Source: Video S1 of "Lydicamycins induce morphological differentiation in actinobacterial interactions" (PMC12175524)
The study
The authors grow pairs of actinobacteria isolated from the same Danish soil site side by side on agar, and use time-lapse imaging, mass spectrometry imaging, mutants and transcriptomics to study how neighbouring colonies affect each other.

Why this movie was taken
It follows the basic co-culture of two wild isolates, Streptomyces sp. P9-2B2 and Kitasatospora sp. P9-2B1. Per the methods, spots of 10 µl of spore stock (10^5 CFU/ml) were placed 1.5 cm apart on potato dextrose agar and kept at 30°C. One whole dish is seen, with three left-right pairs of spots, one above the other. The labels do not say which strain is on which side. There is no stain or fluorescent marker; colony size, colour and surface texture are the readouts. The methods give one image every 60 min, and the caption a 10-day period; 228 frames would be about 9.5 days. No clock or scale bar is printed.

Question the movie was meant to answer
How do the size, colour and surface of each colony change over time beside the other strain, and is any change related to the neighbour's position?

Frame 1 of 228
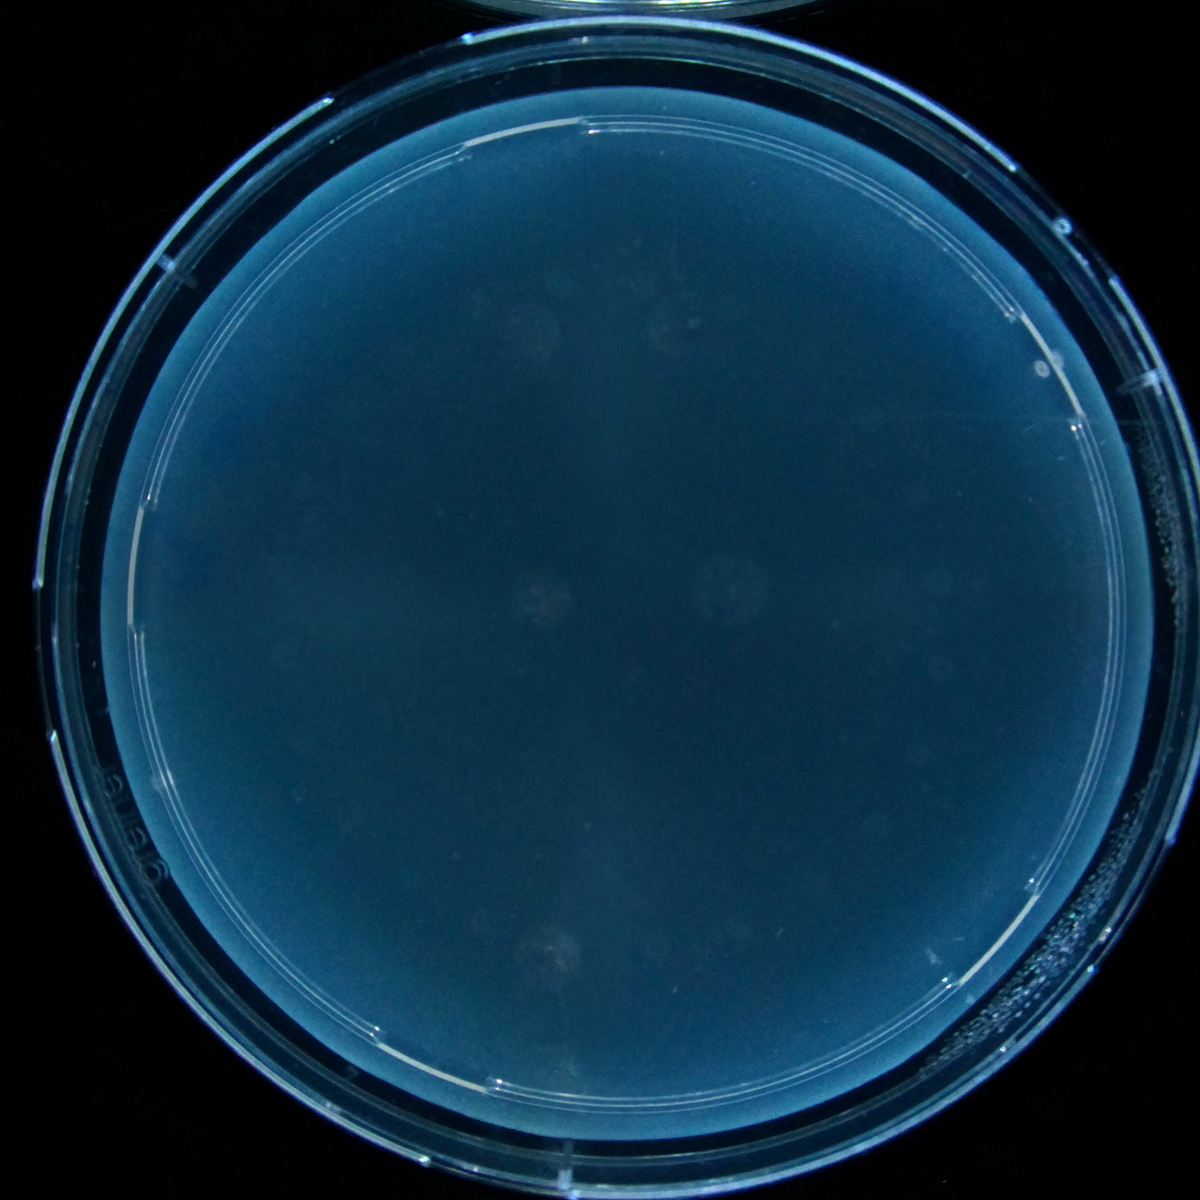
Two filamentous soil bacteria, a Streptomyces and a Kitasatospora, are at the very start of colony growth, each seeded as about 1,000 spores per spot (10 µl at 10^5 CFU/ml). In these relatives, spores germinate into branching hyphae that grow from their tips and fuse visually into a dense substrate mycelium anchored in the agar. Later, usually as nutrients run down, aerial hyphae rise and divide into spores, turning the surface powdery, and this switch often coincides with the making of pigments and antibiotics. Because each pair shares one sheet of sugar-rich agar, nutrients, acids and secreted metabolites can diffuse between the neighbours long before they touch. The experiment asks whether that exchange changes either colony's spread, pigment or sporulation; a response graded from the side facing the partner would point to a diffusible cue, and the three pairs serve as repeats.

For now there is no established mycelium: the inoculation sites are only ghostly discs, barely paler than the agar, and the lower right one is hardly detectable. They are probably dried drop residue with dormant or germinating spores, which cannot be resolved here. No pigment, aerial growth or asymmetry toward a neighbour is visible, so this is the pre-interaction baseline, and the strains cannot yet be told apart.

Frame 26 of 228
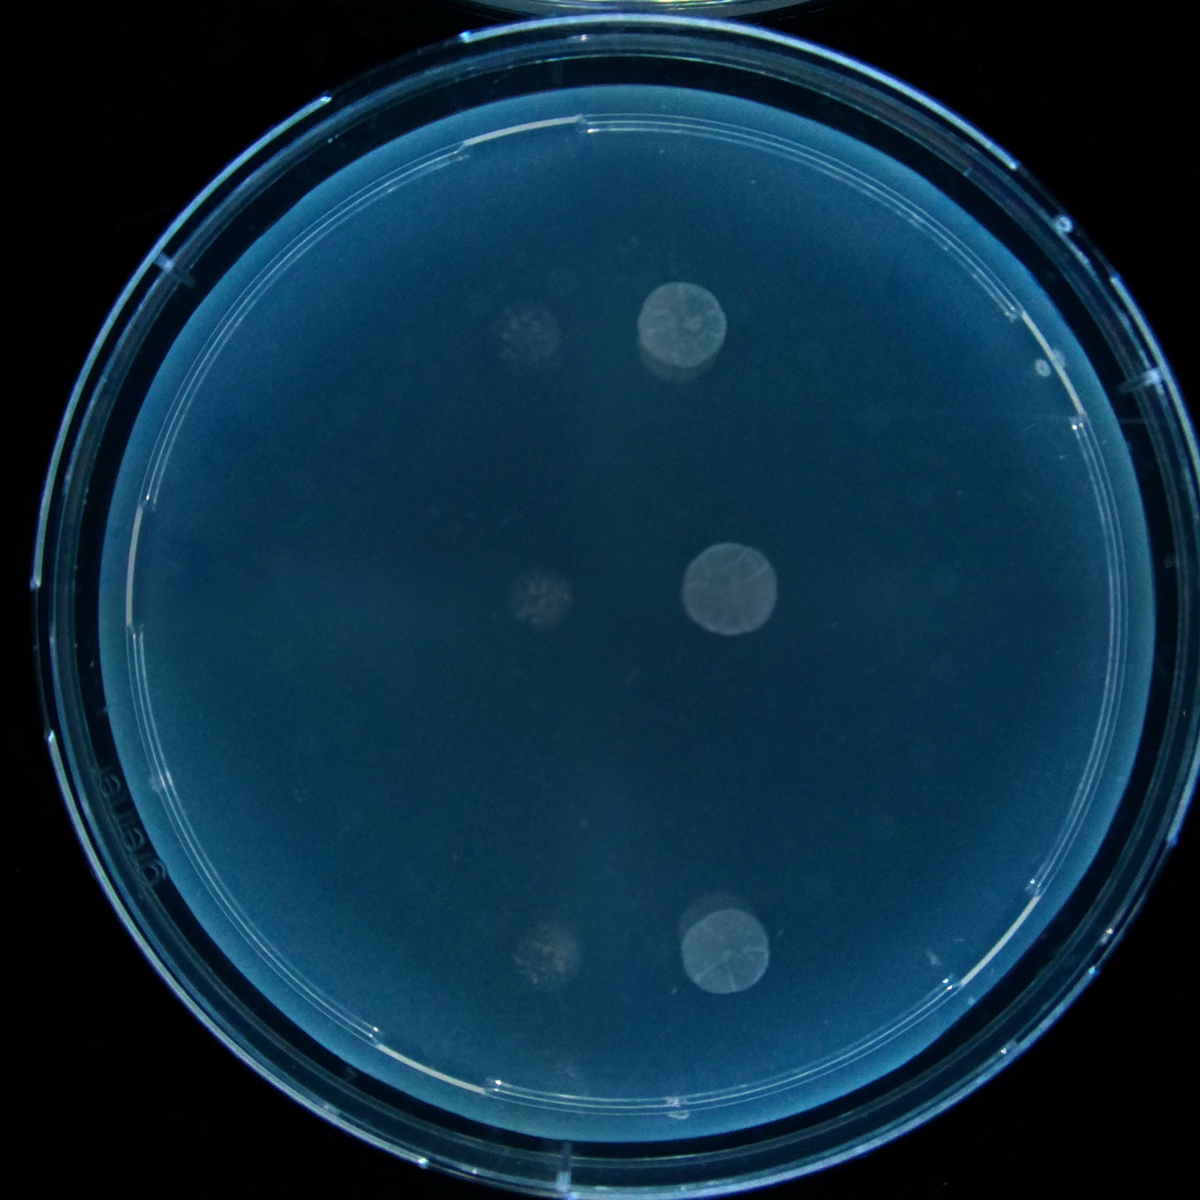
The right-hand strain has germinated and built a continuous mycelium in about a day, while its partner is still barely past the start. Nothing changed for roughly the first eight hours, which fits spores swelling, germinating and sending out hyphae too sparse to scatter light. The right-hand spots emerged at about 12 hours and then thickened quickly as branching multiplied the growing tips. They first filled the drop footprint and are now edging outward, with fine creases across them, probably where the crowded mycelium buckles.

The left-hand spots remain faint and grainy, suggesting scattered microcolonies that have not merged. Because all three pairs agree, this is probably a strain difference in germination or growth rate, although fewer viable spores or early inhibition cannot be excluded without a solo control. The fast colonies have round, even margins and no pigment, so no response to the neighbour is visible yet. The faint crescents beside two of them are probably reflections, not secreted halos, since they face the dish centre rather than the partner.

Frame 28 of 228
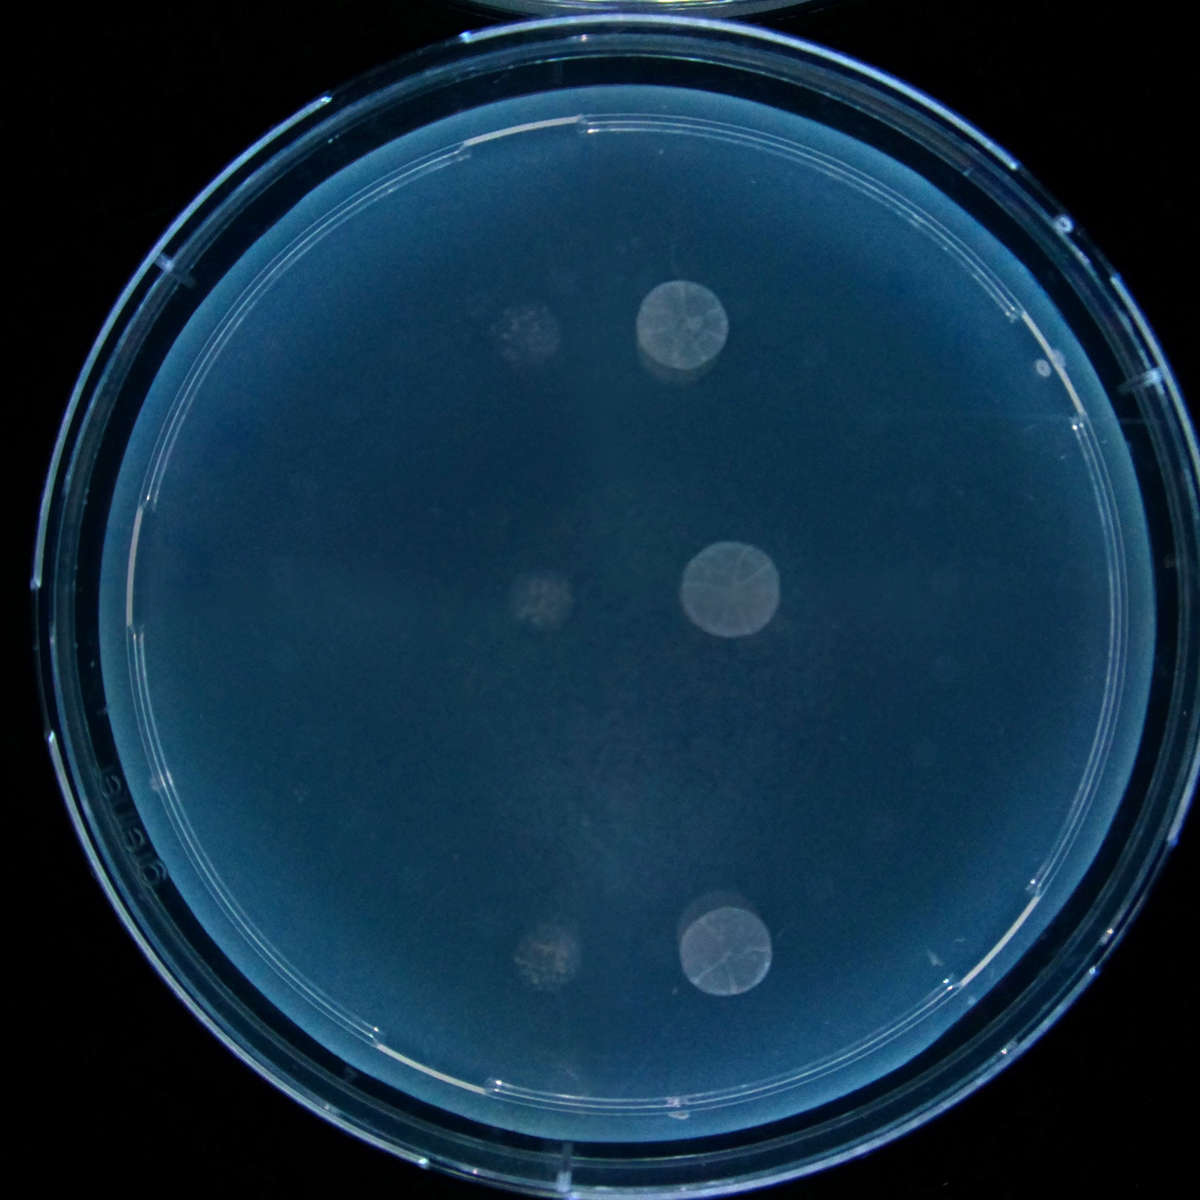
The right-hand mycelium keeps spreading steadily, while its partner makes no detectable progress. Over these two hours each right-hand colony widens by only a few percent, roughly 0.3 to 0.4 mm if the 1.5 cm spacing is used as a ruler, close to the limit of what can be measured here. This outward creep probably comes from hyphal tips extending into fresh agar at the rim, while branching thickens the mycelium behind them.

The creases look slightly sharper and many run radially, which fits compression in a mat that grows while anchored to the agar, though uneven drying could also contribute. Margins stay round, with no flattening or extra growth toward the partner, so any diffusing signal or inhibitor has not yet visibly altered spread.

The left-hand spots remain grainy and unmerged. The brief haze across the dish is probably condensation, not a lawn of growth or secreted material, because it had mostly cleared an hour later.

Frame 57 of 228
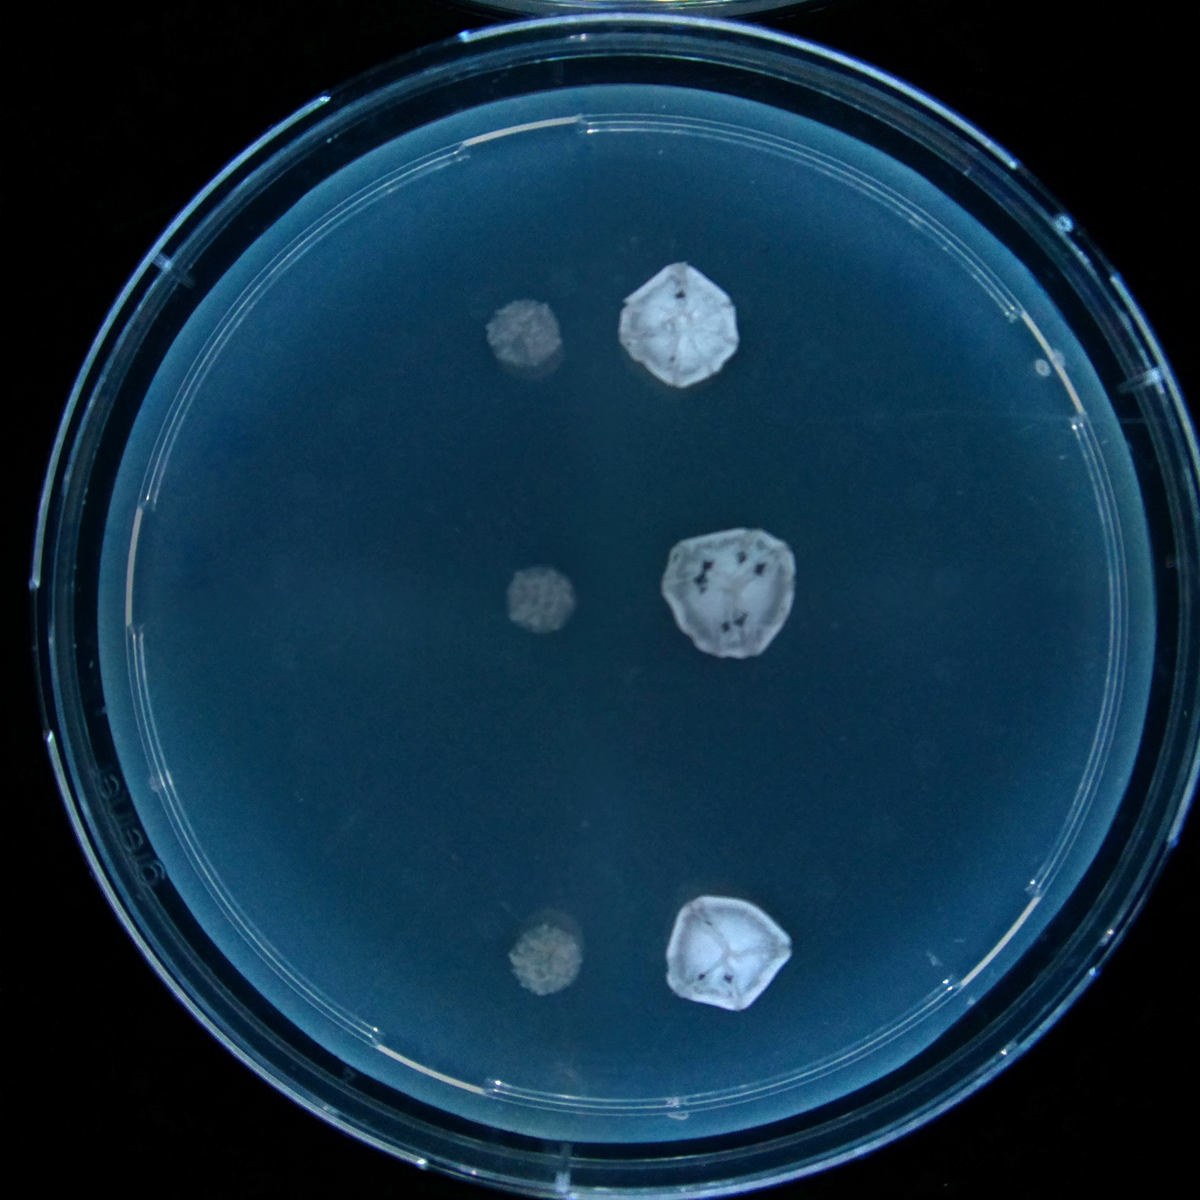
The right-hand strain shifts from spreading to developing: its mycelium slows its outward advance, then whitens, probably as aerial hyphae rise from the surface. Its colonies gain about 2 to 2.5 mm in diameter over 29 hours, most of it early. Whitening comes in the last 5 to 10 hours, starting in the older interior while the rims stay greyer. The middle colony runs only an hour or two behind; it looks later partly because the dish centre is more weakly lit. Whether spores have formed cannot be told.

Before this, growth stress reshaped the mats: a few creases became dominant ridges, margins turned polygonal, and angular dark patches opened beside the ridges. These are probably tears or lifted gaps, although fluid droplets or local pigment are possible. The corners point different ways in the three colonies, and whitening does not favour the partner's side, so neither suggests a directional cue.

The left-hand microcolonies thicken into dense, knobbly colonies and now spread too, by roughly 1 mm in diameter, so this strain is viable and not fully blocked. It is still paler and smaller; slow growth and partial inhibition remain indistinguishable.

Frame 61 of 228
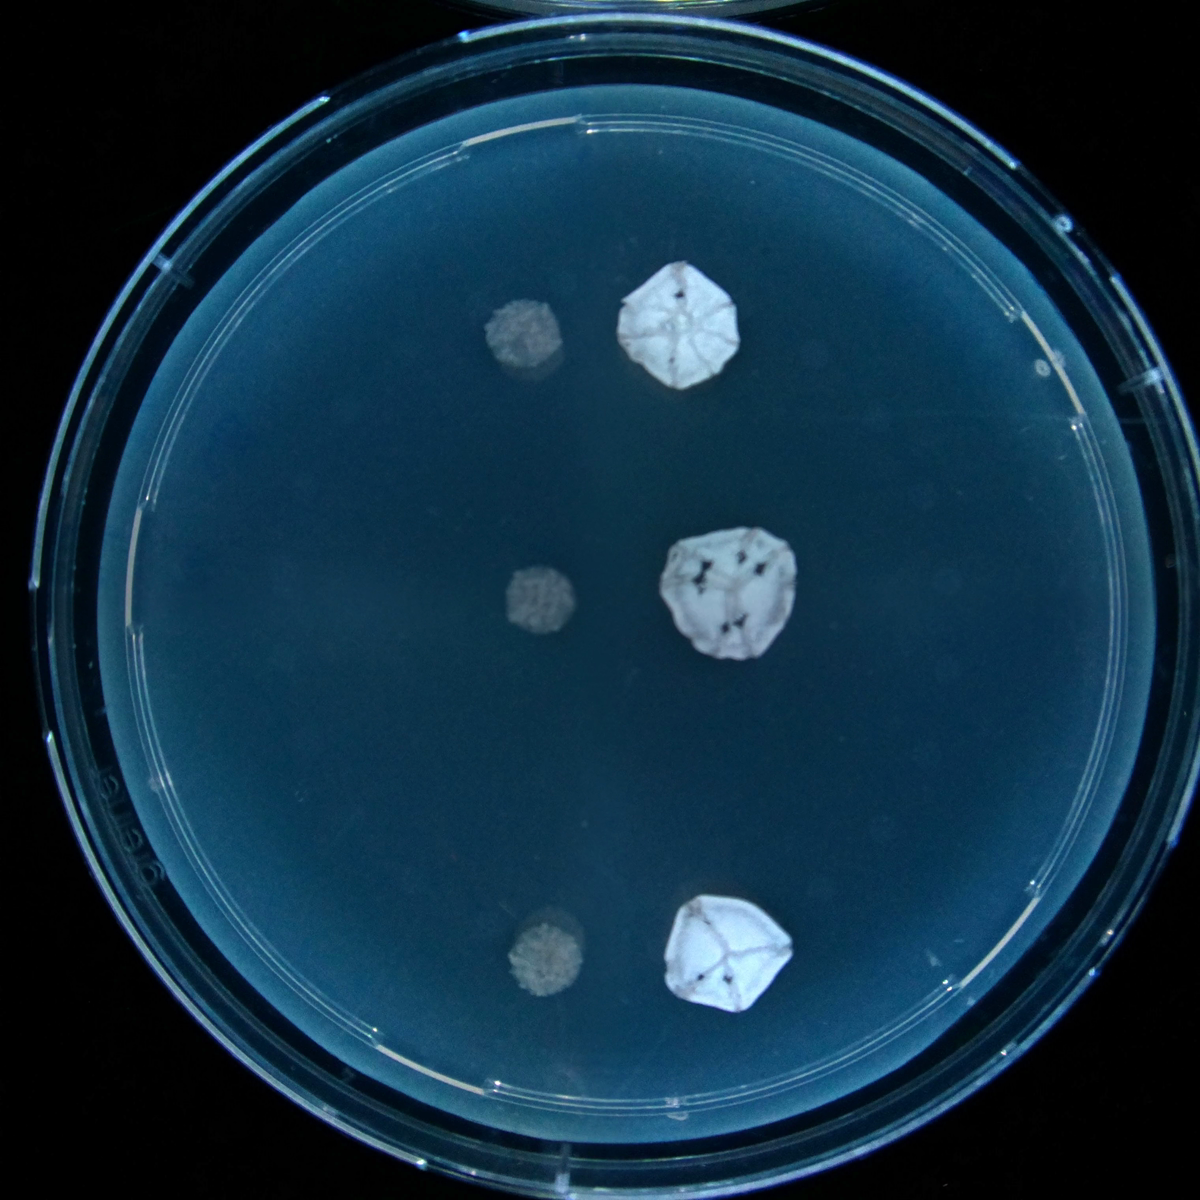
The right-hand strain is spreading its aerial layer over nearly the whole colony, so within four hours development overtakes outward growth. White cover, probably aerial hyphae, fills the rims that were grey and thickens in the interior. The middle colony, which lagged, catches up but stays the least even, while diameters gain only about 2%. Whitening reaches the rim on all sides rather than from the partner's side. Spacing does not explain the lag either, since the lower pair is about as far apart and whitened earlier.

The ridges now stand out as greyish-brown lines because the mycelium around them has whitened and they have not, perhaps because aerial growth is delayed on folded, stressed mycelium; pigment there cannot be excluded. The angular dark patches keep their shape and also fail to whiten, which favours gaps or bare, wet areas over simply younger mycelium.

The left-hand colonies show no measurable change, so the gap in developmental stage widens.

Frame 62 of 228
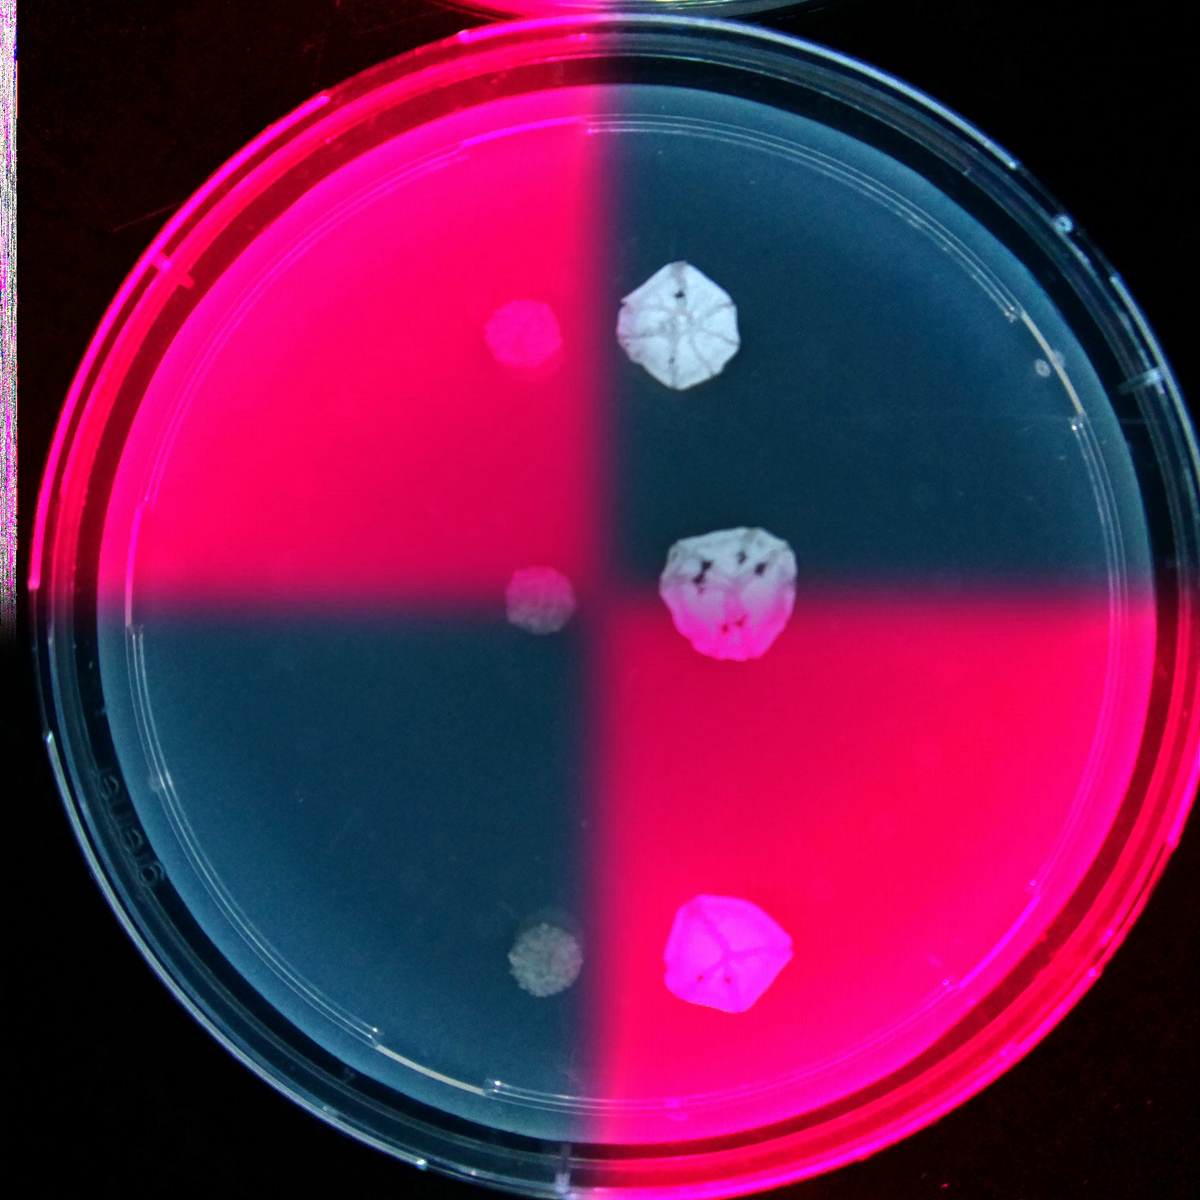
Neither strain visibly changes in this hour. Colony outlines, ridges and dark patches all keep their positions, as expected when a slow-spreading mycelium is sampled one hour apart. The right-hand colonies keep their aerial cover where it can still be judged, on the upper colony and the upper half of the middle one, and the lower left colony stays grainy and compact.

The sudden quadrant-shaped colour is a camera fault, not secreted pigment: it has straight borders, cuts through the middle right colony, and also tints the plastic wall and the background outside the dish. A diffusing metabolite would instead spread as a graded halo from a colony, and a small molecule typically needs about a day to cross a centimetre of agar. Colour in the affected quadrants therefore says nothing about pigment or aerial growth at this time point, and there is still no evidence of a response to the neighbour.

